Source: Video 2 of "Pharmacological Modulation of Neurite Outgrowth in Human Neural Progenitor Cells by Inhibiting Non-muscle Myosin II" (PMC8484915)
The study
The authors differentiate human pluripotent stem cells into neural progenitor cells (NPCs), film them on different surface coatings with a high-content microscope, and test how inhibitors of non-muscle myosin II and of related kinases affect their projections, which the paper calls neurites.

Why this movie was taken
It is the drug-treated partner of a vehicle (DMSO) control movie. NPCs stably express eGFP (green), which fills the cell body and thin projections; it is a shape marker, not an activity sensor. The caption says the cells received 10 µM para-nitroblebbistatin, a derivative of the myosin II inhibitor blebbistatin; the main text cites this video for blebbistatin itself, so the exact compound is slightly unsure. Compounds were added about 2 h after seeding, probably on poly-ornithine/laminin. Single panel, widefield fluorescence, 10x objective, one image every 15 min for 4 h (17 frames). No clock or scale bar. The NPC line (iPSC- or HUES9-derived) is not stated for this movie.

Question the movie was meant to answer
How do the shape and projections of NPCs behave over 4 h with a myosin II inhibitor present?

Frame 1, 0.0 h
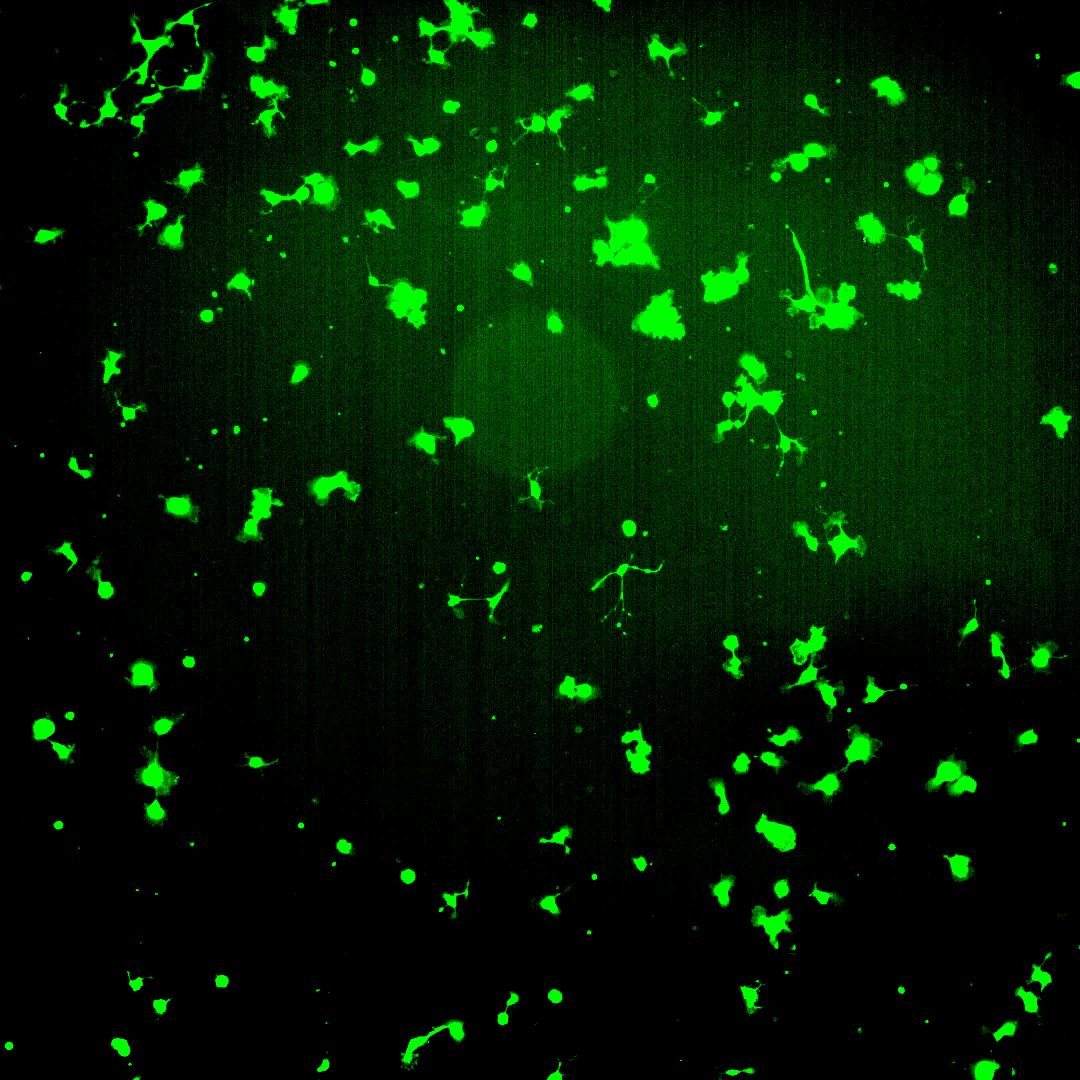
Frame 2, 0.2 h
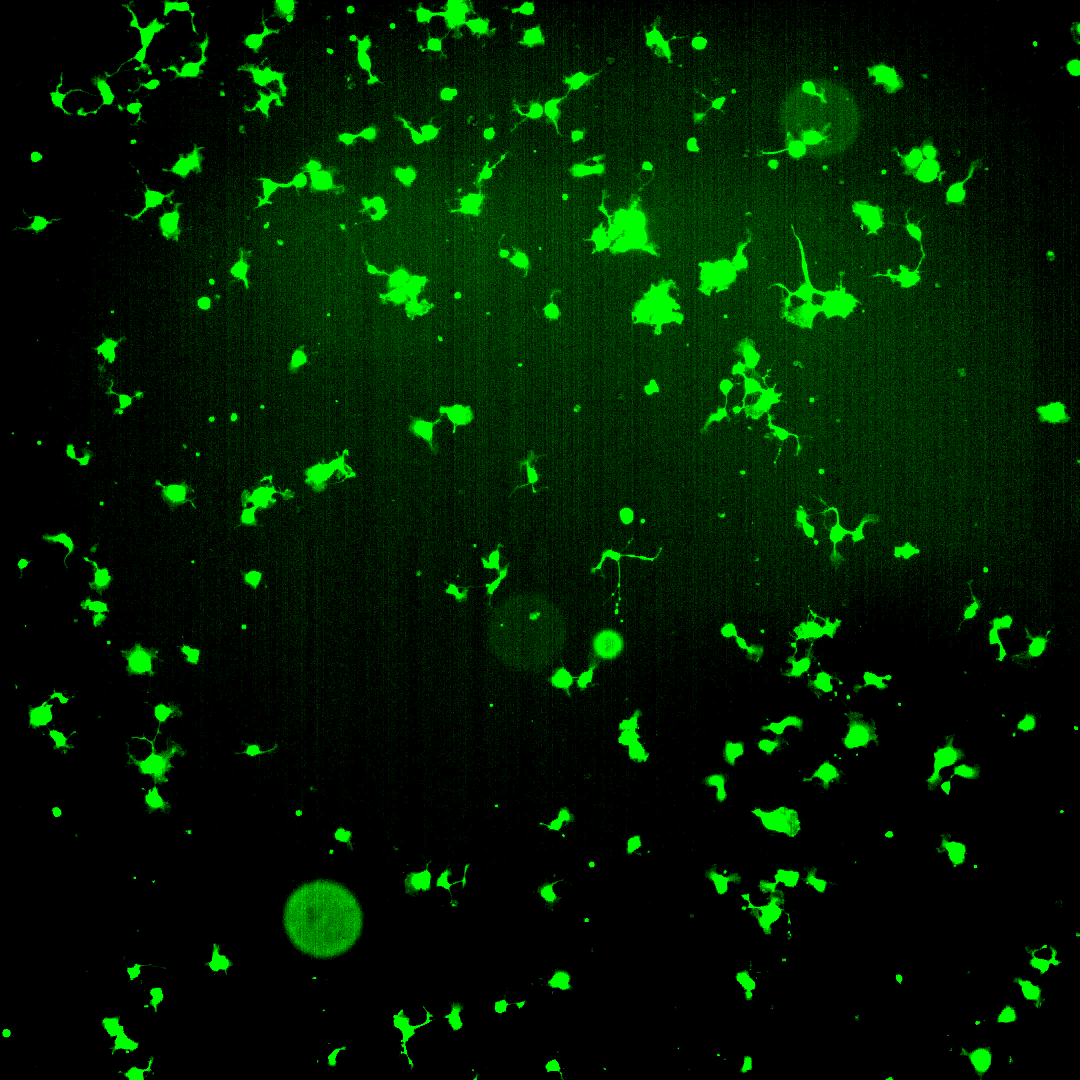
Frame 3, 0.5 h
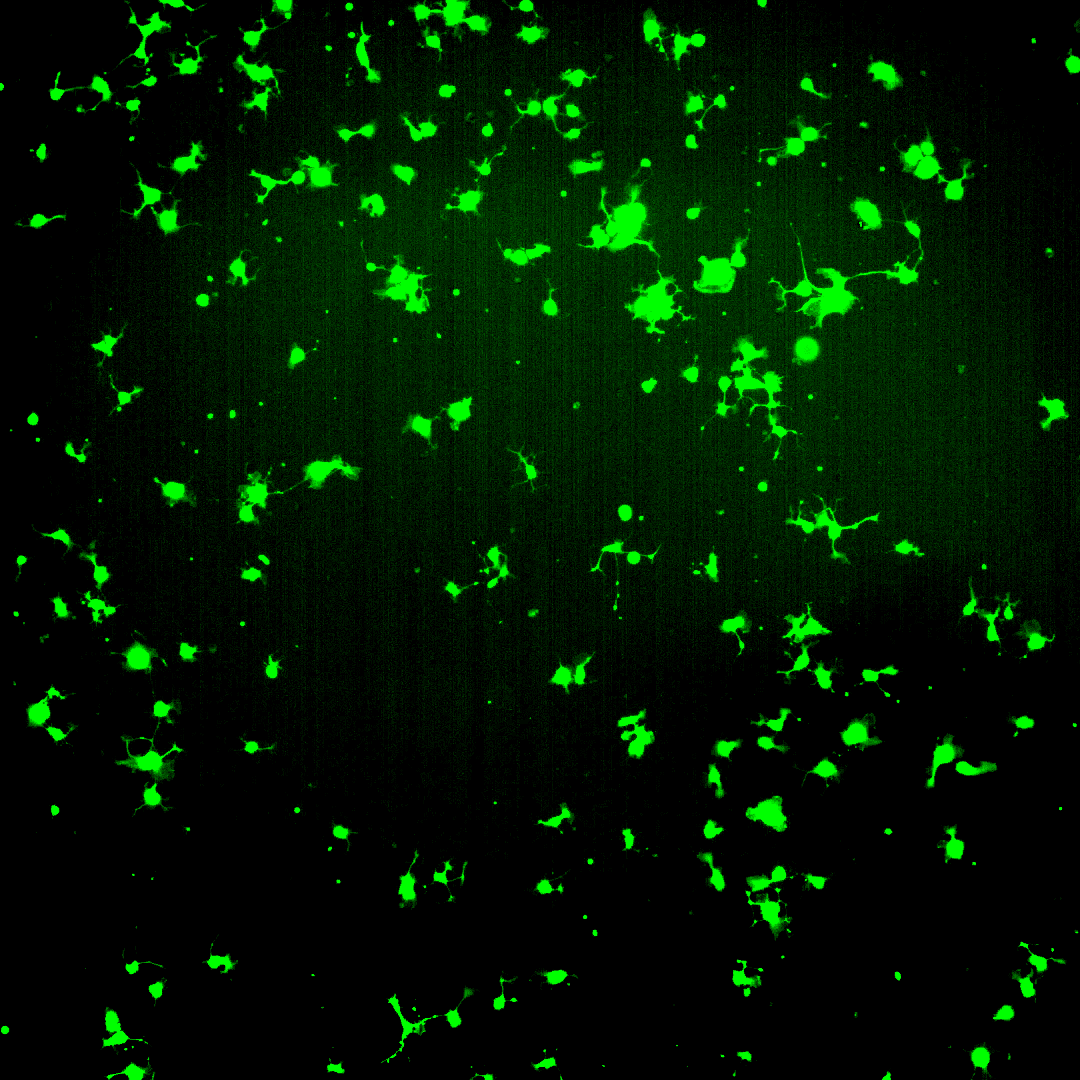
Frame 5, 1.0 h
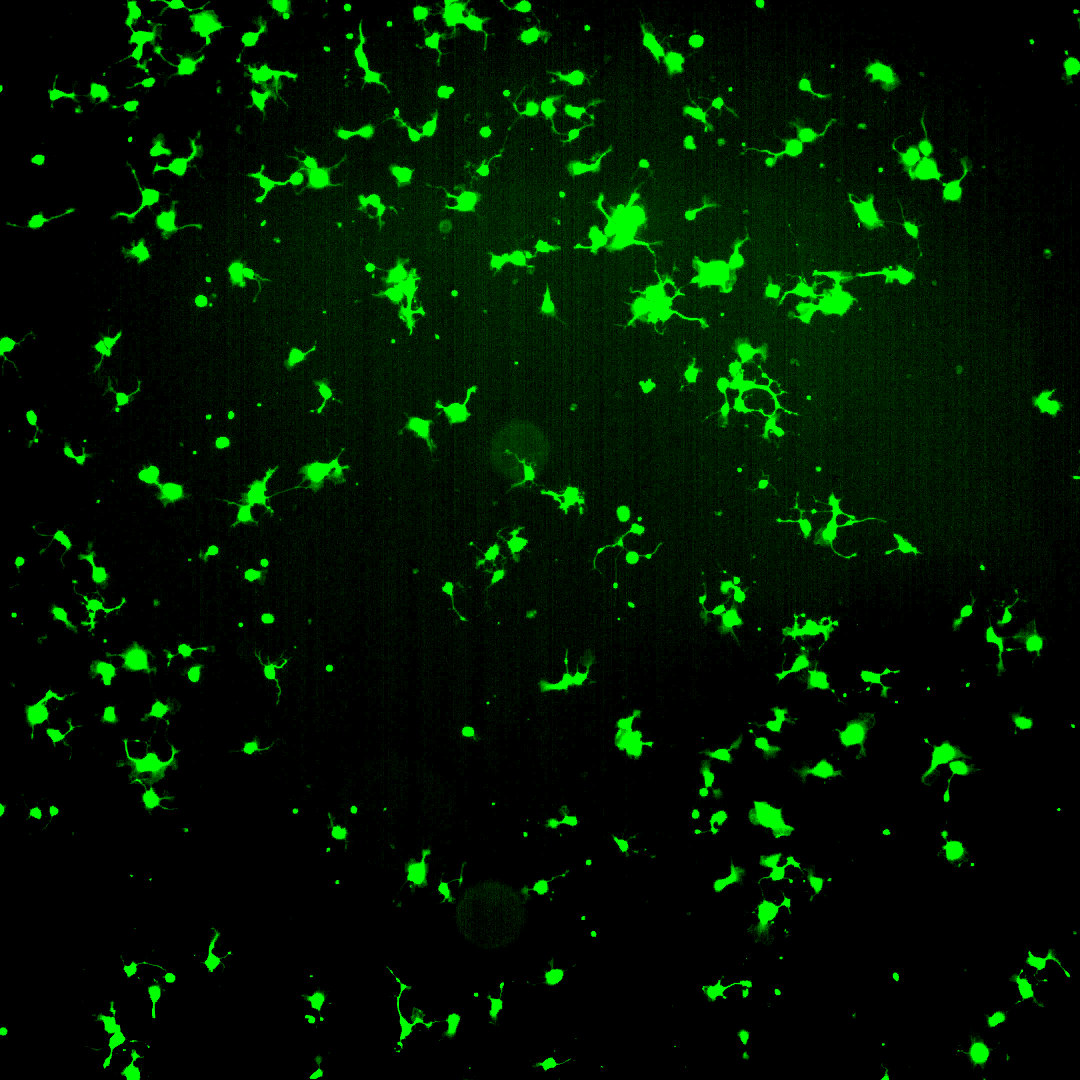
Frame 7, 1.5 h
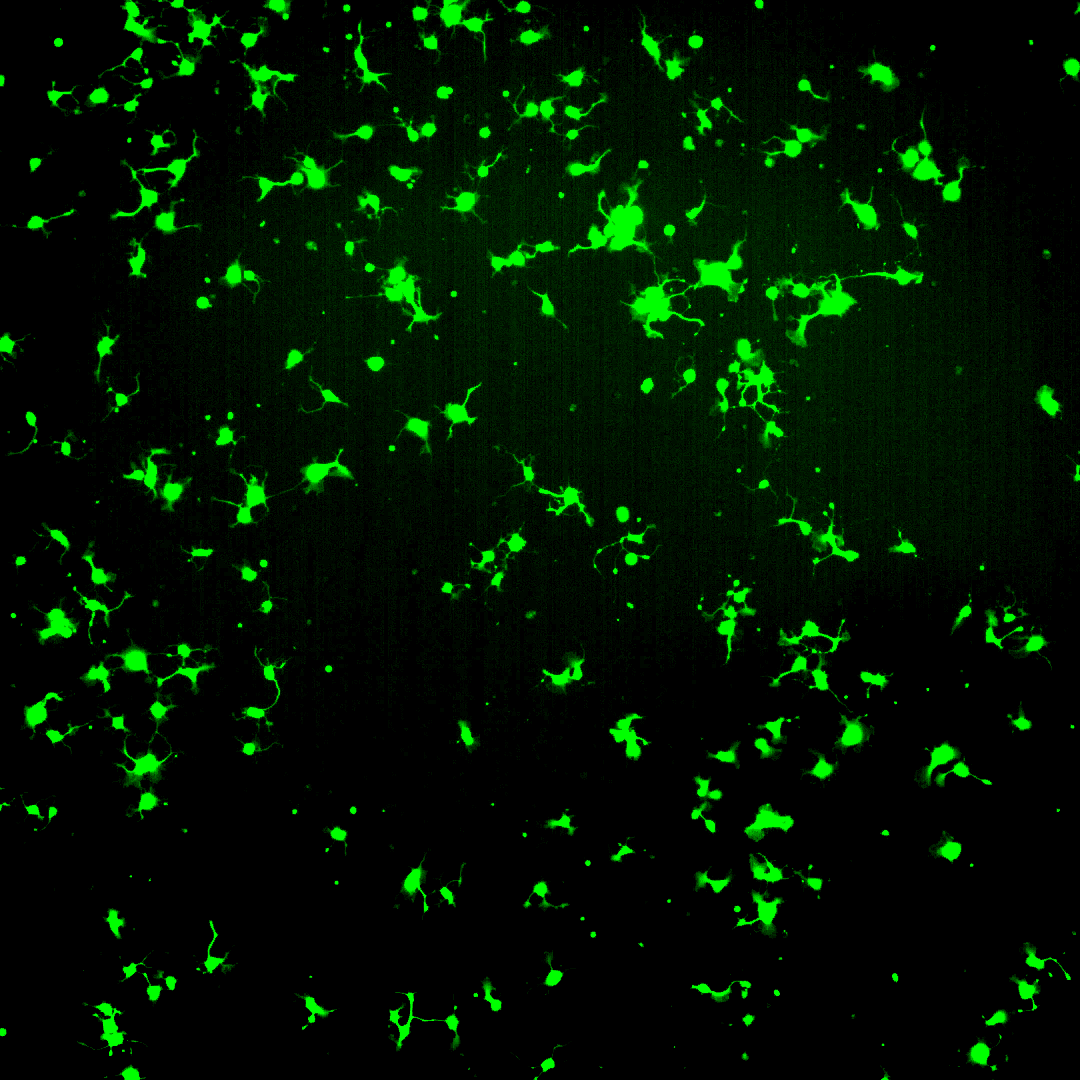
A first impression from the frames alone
Cell bodies stay anchored while their arms are repeatedly remade. Seen: the large clusters and many branched cells keep nearly the same positions for 4 h while arms and fans turn over in 15 min steps. My notes give a median body shift of about 9% of a round cell's width per step, against about 40% in vehicle. Known: myosin II can drive soma translocation in migrating neurons. Inference: myosin II inhibition may separate body movement from protrusion in NPCs. If so, arms are not failing to form; they fail to pull the body along. The background question concerns projections, so this motility effect could be missed by neurite scoring. One field per condition, with unequal density and clustering, limits the causal claim.

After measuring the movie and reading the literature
Drug-treated cell bodies stay put, arms still change
In one filmed field of human neural progenitor cells given a myosin II inhibitor, cell bodies moved about three to five times less than in one untreated partner film, although their arms kept changing and lengthening; whether the drug itself caused this was not tested with replicates.

What could not be tested comes first: there is one treated field and one vehicle field, with no washout, nuclear label or matched coatings. The movement difference is seen; its cause and mechanism are inferred.

A migrating neural cell typically reaches out an arm and then moves its body after it. The first reader proposed that with myosin II inhibited, reaching continues but the body no longer follows.

After removing an early stage shift, debris scattered by 0.31 px in the treated movie and 0.34 px in the vehicle movie, so registration is equally good. Treated bodies then moved a median 0.95 px per 15 min (3021 links) and vehicle bodies 4.6 px (1568 links), about 9% and 50% of a body width. Isolated, radius-matched, arm-bearing bodies gave 0.64 px (423 steps) against 3.94 px (110 steps), at all three thresholds in the same direction, so density and clusters are not the reason. Body masks also overlap more in drug, 0.83 against 0.48 after 15 min.

Several measurements limit this. Over the whole movie the net difference is about three-fold (2.0 px in 110 tracks, 6.0 px in 37), and vehicle paths make little net progress (net/path 0.20), so outline changes may inflate the per-step figure. The wells differ from the first interval. Some treated cells do move: 23% of 2730 steps exceed 2.5 px. Arms change while the body stays in about 496 of 819 treated steps against 61 of 334 in vehicle, but arm turnover is lower in drug, 0.70 against 0.89. Arms are therefore not remade faster, and arm area rises in both movies.

The paper passages and figures I read do not measure body movement. Supplementary Figure 4 shows an inhibitor-treated poly-ornithine/laminin field with nearly all bodies in place after 4 h. Laminin-only and Matrigel fields cannot be matched, and the blebbistatin stills of Figure 2 look rearranged. These count against a general effect, or point to dependence on the coat. Figures 1 and 6 and Supplementary Figure 1 were not opened; their captions name no motility data.

The nearest opened paper shows that myosin II moves the body after process extension in olfactory interneurons, and that blebbistatin impairs it. Left as new is only the setting: human progenitors on a flat coat.

My verdict is a real difference between two fields, with myosin II inhibition the likeliest main cause at about 60%, and a new case of a known kind. Replicate wells on several coats, with nuclear labels, vehicle pairs and washout, would decide it.

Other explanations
1. Well, coating or batch difference. For: one field each; coating not stated; new bodies keep settling in the treated well (peaks 161 to about 215); the wells differ from the first interval; on pOrn alone bodies hardly move in NBS. Against: an NBS pOrn/laminin pair also stays put. Not excluded. About 22%.

2. Density or clustering. For: treated field denser. Against: isolated bodies differ as much. About 4%.

3. Measurement: vehicle bodies are flatter and change outline, which counts as motion. For: net/path 0.20 in vehicle; net ratio only about 3-fold; even near-round vehicle objects moved 3.1 px against 0.55. Against: radius matching, three thresholds, mask overlap, and cells seen to relocate. Likely inflates the size; about 6% as full explanation.

4. Drift or display scaling. Against: equal debris residual; thresholds agree, although saturation is constant within each movie, suggesting per-frame scaling. About 1%.

5. Toxicity or photodamage. Against: arms grow; paper reports no significant cell loss. About 5%.

6. Tethering by longer arms, downstream of the same drug: cannot be separated from lost traction here (about 2% as a cause independent of lost contraction; otherwise included in the main explanation).

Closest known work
Nearest, opened at passages: PMC11790904. Migrating olfactory interneurons: actomyosin contraction moves the soma after leading-process extension; blebbistatin (100 uM) or ML-7 inhibits translocation similarly to Tmem63b knockdown, where processes lengthen while the soma lags. Same: body movement separable from process extension and myosin II dependent. Differs: post-mitotic neurons in 3D Matrigel, tenfold higher dose. What is left as new: only the cell type and setting (human PSC-derived NPCs, 2D, 10 uM nitroblebbistatin), from one field.

PMC3522601 (opened at passages): Schwann cells; frontal ML-7 or BDM gradient collapses the front and reverses soma movement, rear application accelerates it. Same: myosin II and soma translocation. Differs: local gradients, glia, front collapses, so not the same outcome.

Abstract openings only: PMC5498622 (olfactory ensheathing cells, polarized myosin II), PMC4289176 and PMC5331215 (granule neuron nucleokinesis), PMC7566000 (NMII review). Schaar and McConnell 2005, cited in PMC11790904, was not opened. No paper on NPC body arrest was found in 8 searches, which cover only openly licensed titles and abstracts.

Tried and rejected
Uncorrected medians (1.3 vs 5.6 px) discarded for debris-registered ones. Round objects rejected as static controls (vehicle median 3.1 px), debris used instead. Faster arm remodelling under drug rejected: turnover is lower than in vehicle. Anchoring limited to clusters rejected. A uniform five-fold effect rejected: net displacement differs about three-fold. Anchoring of every body rejected: 23% of treated steps exceed 2.5 px. Figure pixels were not available in the sandbox, so Supp. Fig. 4 was judged by eye.

